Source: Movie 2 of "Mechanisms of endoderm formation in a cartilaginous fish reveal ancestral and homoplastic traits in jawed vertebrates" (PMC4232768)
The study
The authors examine how endoderm forms in the catshark Scyliorhinus canicula, a cartilaginous fish with large, yolk-rich eggs. They use gene expression, histology, dye labelling of cells and a drug that blocks Nodal/activin signalling.

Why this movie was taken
It is part of the basic description of the embryonic stages studied, and covers the later of two filmed periods (stages 11 to 15 in the legend). No treatment, fluorescent marker or dye is mentioned for it. It is a single-panel, low-magnification colour view of one embryo seen from the dorsal side, lying on the yolk, with anterior to the left and posterior to the right. The disc of embryonic tissue on the yolk is called the blastoderm. A clock (h:min) and stage labels are printed in the frames; the usable frames run from 32:00 (labelled stage 12) to 103:00 (labelled stage 15). What the clock's zero refers to is not stated. The frame interval is not given; the clock and frame count suggest roughly half an hour. Scale bar 1 mm.

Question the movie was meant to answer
How do the size, shape and outward appearance of the blastoderm and embryo change over these stages, and in which regions?

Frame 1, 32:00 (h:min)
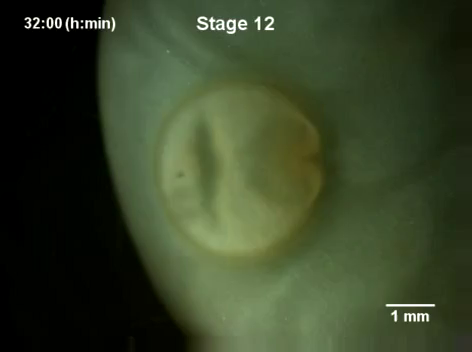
The embryo is a disc of cells, the blastoderm, lying on a yolk too massive to cleave, which feeds it through a yolk syncytial layer beneath. In catshark, other work shows that the blastoderm margin spreads over the yolk while its posterior part turns inward. There, under Nodal/activin signalling, cells form mesoderm and endoderm, and the overhanging edge roofs the archenteron, the future gut cavity. This untreated, unlabelled movie asks how spreading and axis building are shared between regions. Only tissue thickness and relief give contrast, so cell movements and fates must be inferred.

At stage 12, the blastoderm is still a nearly circular disc, about 3.4 mm along the future axis and 3.6 mm across it, covering a small part of the yolk. It is already polarised: the posterior margin is sharply outlined and indented at the midline between two slightly raised lobes, consistent with the start of the embryonic axis, while the rest of the margin is smooth. The tissue just in front of the notch looks darker, perhaps because it overlies the archenteron or is thinner. Anteriorly, a dark transverse trough backed by a pale ridge probably marks where the sheet sags or folds over the fluid-filled cavity beneath. No raised neural folds or distinct head are visible yet.

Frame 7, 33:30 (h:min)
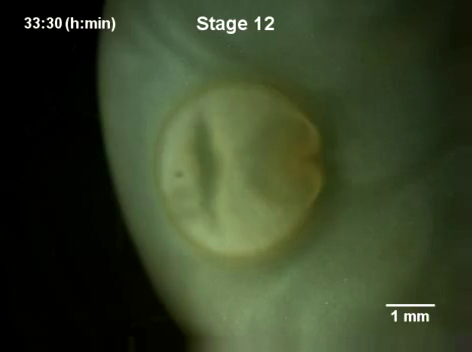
The blastoderm appears to hold its shape over these 90 minutes, but this stillness says little about the embryo. The recorded picture is hardly refreshed between 32:00 and 33:30, less than any later stretch of the same length, so slow spreading would not show even if it were under way. The apparent pause should not be read as a pause in spreading, cell division or inward movement at the posterior margin.

What the scene does show is a disc about 3.4 by 3.6 mm with a posterior midline notch, two flanking lobes and an anterior trough and ridge, all unchanged. Whether the notch is a stable site of axis formation, and the trough a lasting sag in the sheet, cannot be tested over this interval. A slow pace would fit a cool-water shark embryo; zebrafish blastoderms, by comparison, cover their much smaller yolk within hours.

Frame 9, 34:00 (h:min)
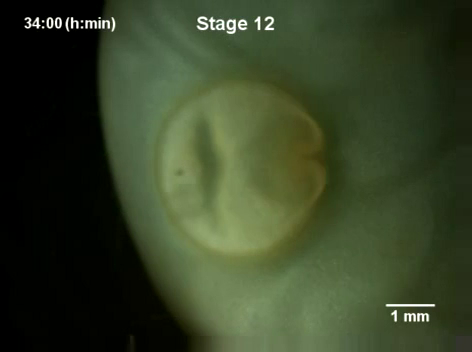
The posterior margin, where the embryonic axis is forming, is seen to have advanced: its two lobes bulge about 0.07 mm farther over the yolk, and the midline notch between them looks deeper and more sharply cut. Because the picture was barely refreshed before this moment, the step probably gathers up to two hours of change. It then matches slow outgrowth of about 0.03–0.04 mm per hour and is no sudden event.

The lobes may be growing out as cells gather and turn under at the rim, while the midline lags and becomes a cleft. A lifting or relaxing of the overhanging edge on the fluid beneath could give the same small shift without new tissue. Persistence in later frames would favour growth. The anterior margin does not move measurably, so the disc has not simply slid backward, and the anterior trough and ridge are essentially unchanged.

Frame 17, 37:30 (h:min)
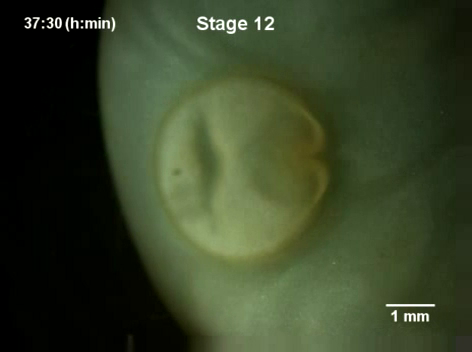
The blastoderm is now spreading measurably, most at its posterior lobes and more slowly elsewhere. Over 3.5 hours the lobes advance nearly 0.1 mm, each lateral edge about 0.06–0.07 mm, and the anterior margin about 0.05 mm at most. The disc thus widens gradually from about 3.65 to 3.8 mm across the embryonic axis. These shifts, of about 0.02–0.03 mm per hour, are close to the limit of what can be resolved. Marginal cells probably crawl outward over the yolk as the sheet behind them thins and adds cells, but a flattening dome could contribute.

The lobes keep their earlier bulge around the persistent midline notch. That favours lasting remodelling over a brief lift of the edge. Their rims now stand out as smoother, more continuous pale arcs, consistent with tissue thickening or folding under there, though surface views cannot show cells turning inward.

The anterior trough looks narrower and lies slightly closer to the anterior margin, so the sheet there may be slowly stretching or settling over its cavity.

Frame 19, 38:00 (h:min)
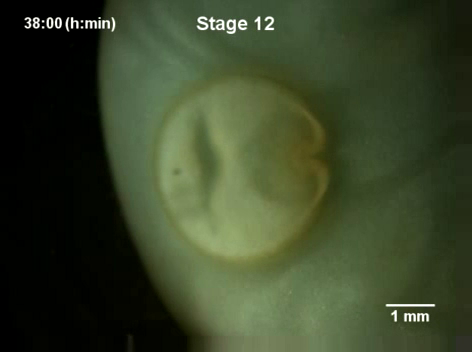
The blastoderm shows no resolvable change in outline over this half hour, as expected if it is still spreading at the slow pace seen before. At about 0.02 mm per hour, each lateral edge would advance only some 0.01 mm, too little to detect here, so a steady margin does not mean that spreading has paused.

The posterior lobes and midline notch keep their positions. Their pale rims perhaps curve a little more clearly into the notch, which would fit tissue continuing to thicken or fold under beside the midline, but the difference is too slight to count as a step in axis formation.

The anterior trough holds its place and width, its middle looking only marginally darker. The narrowing suggested earlier does not visibly continue, so any settling of the sheet over its cavity is slow or intermittent, and there is no sign of an abrupt collapse or contraction.

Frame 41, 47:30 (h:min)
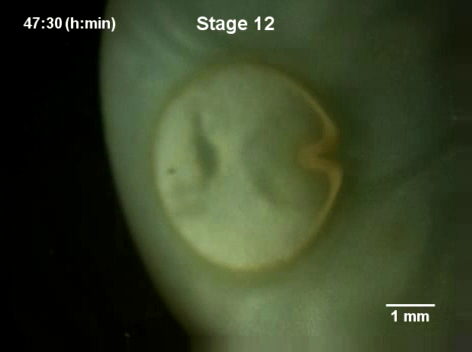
The blastoderm keeps spreading over the yolk, unevenly around its margin. It widens from about 3.8 to 4.4 mm across the axis, so each lateral edge advances about 0.03 mm per hour. The posterior lobes extend by roughly 0.3 mm, while the anterior margin gains only about 0.05 mm. Such sustained, gradual growth makes a simple flattening of the dome less likely, though cell division and sheet thinning cannot be told apart here.

The midline lags behind the lobes, so the notch deepens and the lobes become more angular. The pale rim now runs continuously around the notch and farther along both posterior arms. This fits a thickened or folded margin where, in catshark, mesoderm and endoderm arise; cells probably converge and turn under here, but no individual movements are visible.

The anterior trough shortens, mainly by losing one lateral end, consistent with the sheet being stretched taut or pushed up by fluid beneath. No neural folds are evident yet.

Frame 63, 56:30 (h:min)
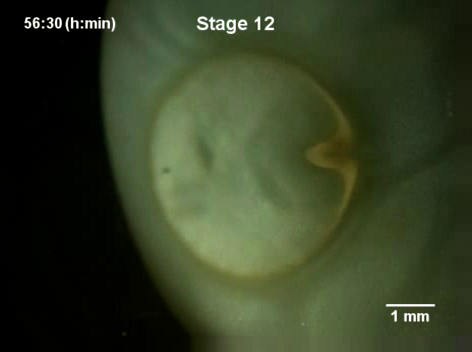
The embryonic axis takes clearer shape while the blastoderm keeps spreading. The posterior lobes advance about 0.3 mm and the front of the V-shaped rim follows by a little over half that, so the region between them lengthens from roughly 0.95 to 1.05 mm. It also narrows as its arms draw together, consistent with cells converging on the midline and extending the axis, though growth by division could contribute. The space I called a notch now looks largely floored by darker tissue; the V is therefore probably the raised border of the forming axis around a median groove, not just an open cleft. Definite neural folds cannot be made out.

The disc widens gradually from about 4.4 to 4.75 mm, about 0.02 mm per hour on each side, and the anterior margin advances only about 0.1 mm. The anterior trough shrinks steadily to a short remnant, which fits progressive tightening or lifting of the sheet.

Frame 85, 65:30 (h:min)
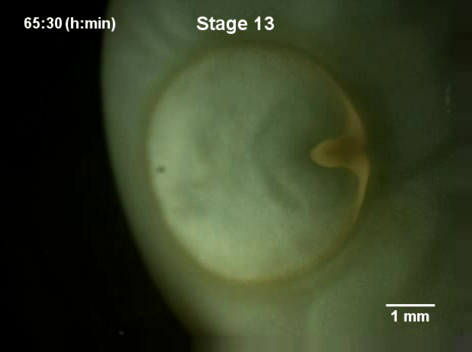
The embryonic axis changes from a pointed V into a blunt, raised tongue as the movie's label passes to stage 13. Its anterior end gradually rounds and widens, and thicker-looking pale tissue replaces the sharp apex. This is probably the future head region broadening as the neural plate forms, although no distinct neural folds are visible. The narrowing noted earlier therefore does not continue at the front. The axis lengthens from about 1.05 to 1.2 mm, mostly by posterior extension: the posterior lobes advance nearly 0.3 mm while the front tip shifts back only about 0.1 mm. Convergence and extension, continued inward movement at the margin and cell division could all contribute.

The blastoderm widens from about 4.75 to 5.0 mm, each side advancing 0.01–0.02 mm per hour. Its anterior margin gains less than 0.1 mm, so outward spread remains posteriorly biased. The anterior trough fades almost completely, consistent with the sheet there becoming taut or being lifted by fluid beneath.

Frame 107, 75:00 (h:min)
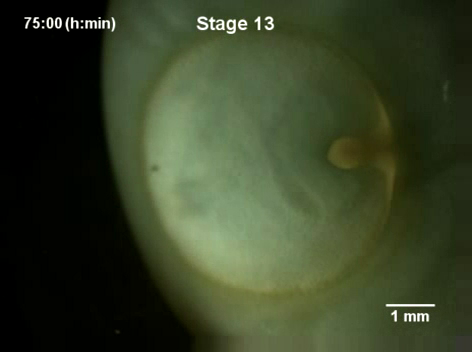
The blastoderm speeds up its spreading, and the embryonic axis is carried backward with it. From about 67:30 the posterior margin advances about 0.07 mm per hour, against 0.03 before, and the head tip retreats at about 0.05 against 0.01. Each lateral edge also roughly doubles its pace, to about 0.03 mm per hour, widening the disc from 5.0 to about 5.65 mm. The anterior margin gains only 0.1 mm and does not visibly quicken, so this is not simply an error in the time base. At about the same time a fine mottling appears in the middle of the sheet and moves outward to its lateral edges over some 4–5 hours. Probably the sheet's tension or its contact with the layer beneath changes, freeing it to expand, but the movie cannot show the cause; warming could also contribute.

Over the whole interval the posterior margin advances nearly 0.6 mm and the head tip shifts back nearly 0.4 mm, so the axis lengthens from about 1.2 to 1.4 mm. Its front becomes a broad knob, about 0.65–0.7 mm wide, ahead of a slight waist. This is probably the head part of the neural plate expanding while cells converge toward the midline behind it. The pale arms beside the base thin somewhat, perhaps feeding cells into the axis. A shallow oblique fold ahead of the axis moves back with it.

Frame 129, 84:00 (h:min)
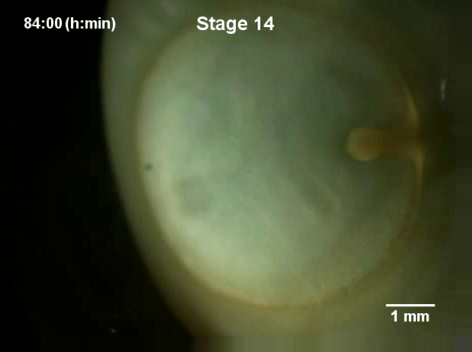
The embryonic axis continues to elongate from its posterior end, and a trunk-like stretch now separates the rounded head region from the margin. The axis grows steadily from about 1.4 to 1.6 mm. The posterior margin advances about 0.6 mm and the head tip moves back about 0.4 mm, keeping the faster pace set at 67:30, with no jump as the label passes to stage 14. Behind the head, the broad flare joining axis to margin becomes a longer, more parallel-sided stalk meeting it in a sharper T. Axial cells are probably still converging and extending while the margin supplies cells, though division and stretching could contribute. The head stays near 0.7 mm wide, so its earlier broadening has slowed. Neural folds and somites remain unresolved.

The oblique fold moves back about as far as the head, while the anterior margin creeps forward only 0.1–0.15 mm. The extra-embryonic sheet between head and anterior margin therefore lengthens by about half a millimetre, through thinning, cell addition or both. The blastoderm also widens, to roughly 6.4 mm, each side still gaining 0.03–0.04 mm per hour, although one lateral edge is dim.

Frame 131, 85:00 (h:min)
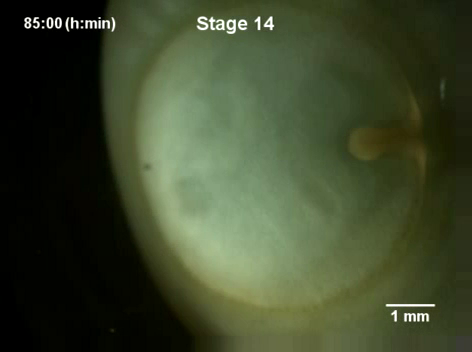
The embryonic axis keeps moving backward with the spreading posterior margin, with no new form resolvable in this hour. The margin advances by roughly 0.05–0.1 mm and the head tip follows by about 0.05 mm, in line with the earlier averages. Axis length therefore stays near 1.65 mm: any net elongation from converging cells or added marginal cells is too small to measure over one hour. The head also keeps its width.

Where the axis meets the margin, a slightly darker midline still separates the two pale arms, as it already did at 84:00. It could be a median dip between thickened margins or simply the gap between the arms; their apparent broadening comes with a change in lighting and is no sign of remodelling. The oblique fold looks softer, yet its contrast varies from moment to moment, so I would not infer that the sheet has relaxed. The anterior margin does not measurably advance, so spread remains biased posteriorly.

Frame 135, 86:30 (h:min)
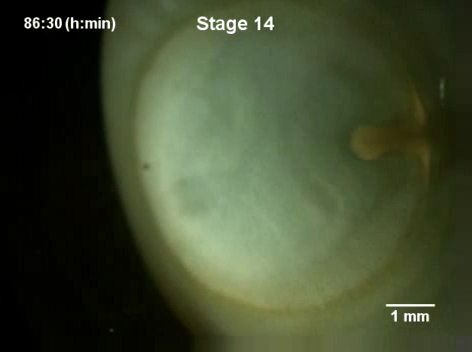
The embryonic axis is still being carried backward as the posterior blastoderm margin spreads over the yolk, with no new structure resolvable in these 90 minutes. The margin advances by a little under 0.1 mm and the head tip follows by about 0.06 mm, so axis length stays near 1.7 mm. Convergence and the addition of marginal cells may well continue, but any net elongation is too small to measure. The head keeps its rounded shape and width in front of the narrower trunk region. The anterior margin moves too little to measure, so spreading remains biased toward the posterior.

The arms where the axis joins the margin still curve into its base, and the darker midline between them persists. Its survival through the lighting change supports a lasting gap or dip there, although the view cannot tell a groove in the axis from a space between the arms. The oblique fold is clearer again, which argues against the sheet having relaxed.

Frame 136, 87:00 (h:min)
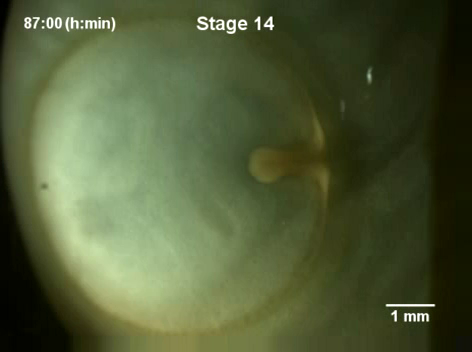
The embryo and blastoderm show no resolvable change in form over this half hour. The anterior margin, oblique fold, head and axis base all shift together by about 2 mm, along with the yolk edge, so the egg was repositioned and this is no burst of spreading. Relative to one another they keep their distances: the axis stays near 1.7 mm. The head appears a little wider, nearly 0.8 mm, but such a step comes with the new view and is probably not growth. Slow margin advance and axial convergence probably continue below what can be measured here.

The more central view shows the lateral margins better and puts the blastoderm near 6.7 mm across.

Where the axis meets the margin, paler arms still flank a darker midline, now under different lighting, which supports a lasting median gap or dip. In this view a faint darker line also runs forward along the midline of the head, compatible with a shallow median groove in the neural plate.

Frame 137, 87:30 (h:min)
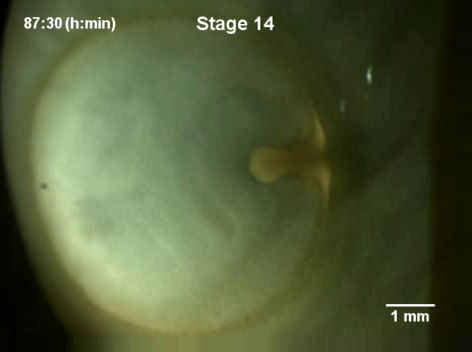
The embryo and blastoderm show no resolvable change over this half hour. The head tip, the axis base and the anterior margin all keep their positions, so the axis stays near 1.7 mm long and the rounded head just under 0.8 mm wide. At the earlier average of about 0.06 mm per hour, the posterior margin and head would move back only some 0.03 mm, about the limit of detection here. Spreading and axial elongation may therefore be continuing slowly. The embryo also holds still after the shift at 87:00, which supports reading that jump as repositioning of the egg.

The paler arms flanking a darker midline at the axis base persist, as does the oblique fold in the sheet. That is compatible with a lasting median dip between thickened margins, but the viewing angle is unchanged, so this is not an independent test. The extra-embryonic sheet toward the anterior margin differs only by faint shading, with no sign of new folding or thinning.

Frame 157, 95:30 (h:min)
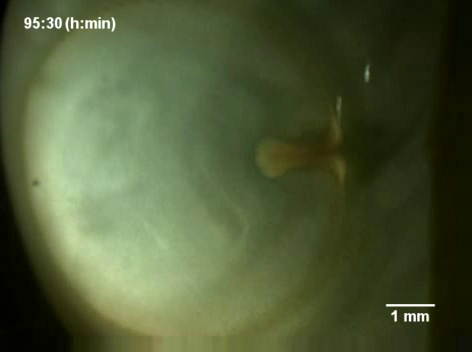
The embryonic axis resumes measurable elongation at its posterior end as the blastoderm expands beneath and around it. The posterior margin steadily advances about 0.35 mm while the head tip moves back only about 0.15 mm, so the axis lengthens from roughly 1.7 to 1.9 mm. Most of the gain lies behind the head, in a longer trunk region, which fits cells converging and being added near the margin, with division possibly contributing. The head widens only slightly, from just under to just over 0.8 mm, while the region behind it tapers. Its outline thus changes from a knob toward a spatula, probably as the anterior neural plate spreads. A faint darker midline can be followed within the head, compatible with a shallow median groove. Behind the head one side of the trunk is shaded, so a groove cannot be judged there, and true folds remain unresolved.

The anterior margin moves outward by nearly 0.2 mm, so spreading is less posteriorly biased than before, unless the egg rolled slightly. Its distance from the head grows by about 0.3 mm, independently showing that the extra-embryonic sheet lengthens. The oblique fold persists and moves back gradually.

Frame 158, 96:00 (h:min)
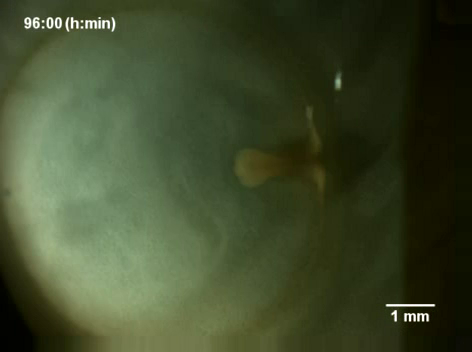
The embryo and blastoderm show no resolvable growth over this half hour. The head, axis base, oblique fold and anterior margin all shift together by roughly 0.5 mm, and the yolk edge moves the same way, so the egg was repositioned, as at 87:00. The yolk edge and a dark speck near the anterior margin shift slightly farther than the embryo does, which suggests that the egg also rolled a little; a real backward advance of 0.15 mm in 30 minutes would be well above the earlier rate.

The axis stays near 1.9 mm long, so axial convergence and posterior addition of cells, if continuing, remain below detection. The head keeps its width of just over 0.8 mm and its tapered, spatula-like outline in the new view, so that shape is not only an effect of viewing angle. The faint midline within the head can still be followed, while the shaded trunk gives no evidence for or against a groove. The anterior sheet changes only in shading and texture, with no evidence of new folding.

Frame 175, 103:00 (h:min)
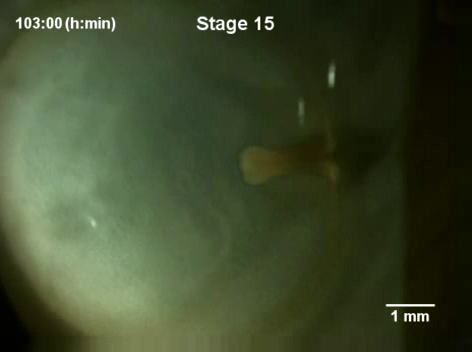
The embryonic axis keeps elongating from its posterior end as the label passes to stage 15. The blastoderm margin at the axis base advances gradually by about 0.3 mm while the head tip moves back only about 0.1 mm, so the axis grows from roughly 1.9 to 2.05–2.1 mm. The gain lies mostly in the trunk, which looks more slender; cells are probably still converging there and being added near the margin, with division contributing.

The head stays just over 0.8 mm wide, but its front gradually becomes blunter and flatter, with a faint darker midline behind it. This is consistent with a broad anterior neural plate around a shallow median groove. In fixed stage 15 catshark, sections show the neural plate elevating in the prospective head, with early somites and a primitive gut in the trunk [PMC13240850]; none of these can be resolved here.

The pale arms shorten into more compact swellings on either side of the axis base. Marginal tissue may be gathering there as paired posterior lobes that feed the trunk, though dimmer light could hide the arms' outer parts. The dark speck in the anterior sheet keeps drifting outward before leaving view, so that part of the sheet probably still spreads, although the anterior margin itself cannot be measured.

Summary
The catshark embryo couples two processes in one cell sheet: the blastoderm spreads over an uncleaved yolk while its posterior margin builds the body axis. In other work, that margin turns inward and forms mesoderm and endoderm under Nodal/activin signalling; here only outward form is visible. At 32:00 the blastoderm was a disc about 3.4 by 3.6 mm with a shallow posterior notch. By 47:30, lobes flanking the notch had grown out and their rims stood out as pale, probably thickened tissue. By 56:30 this border was a lengthening V, and by 65:30 (stage 13) a raised tongue. From about 67:30 the posterior and lateral margins moved roughly twice as fast. By 75:00 a rounded head, about 0.65–0.7 mm wide, lay ahead of a narrower region, and the axis was 1.4 mm long. It reached about 1.6 mm at 84:00 (stage 14) and 2.05–2.1 mm at 103:00 (stage 15), gaining mostly in the trunk. Cells probably converge on the midline and join it from the margin, with division contributing. The blastoderm was about 6.7 mm across by 87:00.

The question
The movie answers this partly. It clearly shows (32:00, 47:30, 75:00, 87:00) that the blastoderm nearly doubles in width, increasing its area three- to fourfold. From 32:00 to 75:00 the posterior margin advances about 1.6 mm, each side about 1 mm, and the anterior margin only 0.3–0.4 mm. The anterior margin lies near the yolk's visible edge, so curvature shortens its apparent movement and exaggerates this bias. The axis arises only posteriorly, changing from notch to V, tongue and spatula-headed rod (38:00, 56:30, 65:30, 103:00). The first two hours cannot be timed finely because the picture is barely refreshed before 34:00, and growth after 87:00 is less certain because the egg was repositioned and the margins dim. Raised neural folds, somites, inward cell movement and endoderm formation are not resolved; in fixed stage 15 catshark the head neural plate is elevating and trunk somites are forming [PMC13240850].

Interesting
First, spreading speeds up at about 67:30. The posterior margin goes from 0.03 to 0.07 mm per hour and the head's backward drift from 0.01 to 0.05, while the anterior sheet hardly changes pace. A fine mottling passes outward across the sheet at about the same time. Confidence is high for the speed change and low for its cause: released tension, changed contact with the layer beneath, or warming. Filming several eggs at logged temperature, with sections timed to the change, would test this.

Second, a dark speck near the anterior margin moves outward by about 0.5 mm between 32:00 and 75:00, while the yolk edge stays put, and ends closer to the margin. If it sits on the blastoderm, the sheet expands mainly behind it rather than at its anterior rim. Confidence is low: it may be debris, and curvature shortens the gap. Dye spots at several distances from the margin, with division labelling, would test this.

Third, the head widens to just over 0.8 mm while the trunk stays narrow, and the pale arms compact into paired swellings by 103:00. This suggests regional differences in convergence and a posterior cell supply. Confidence is moderate for the shapes, low for the mechanism. Cell tracking and dye-labelled arms could test it.

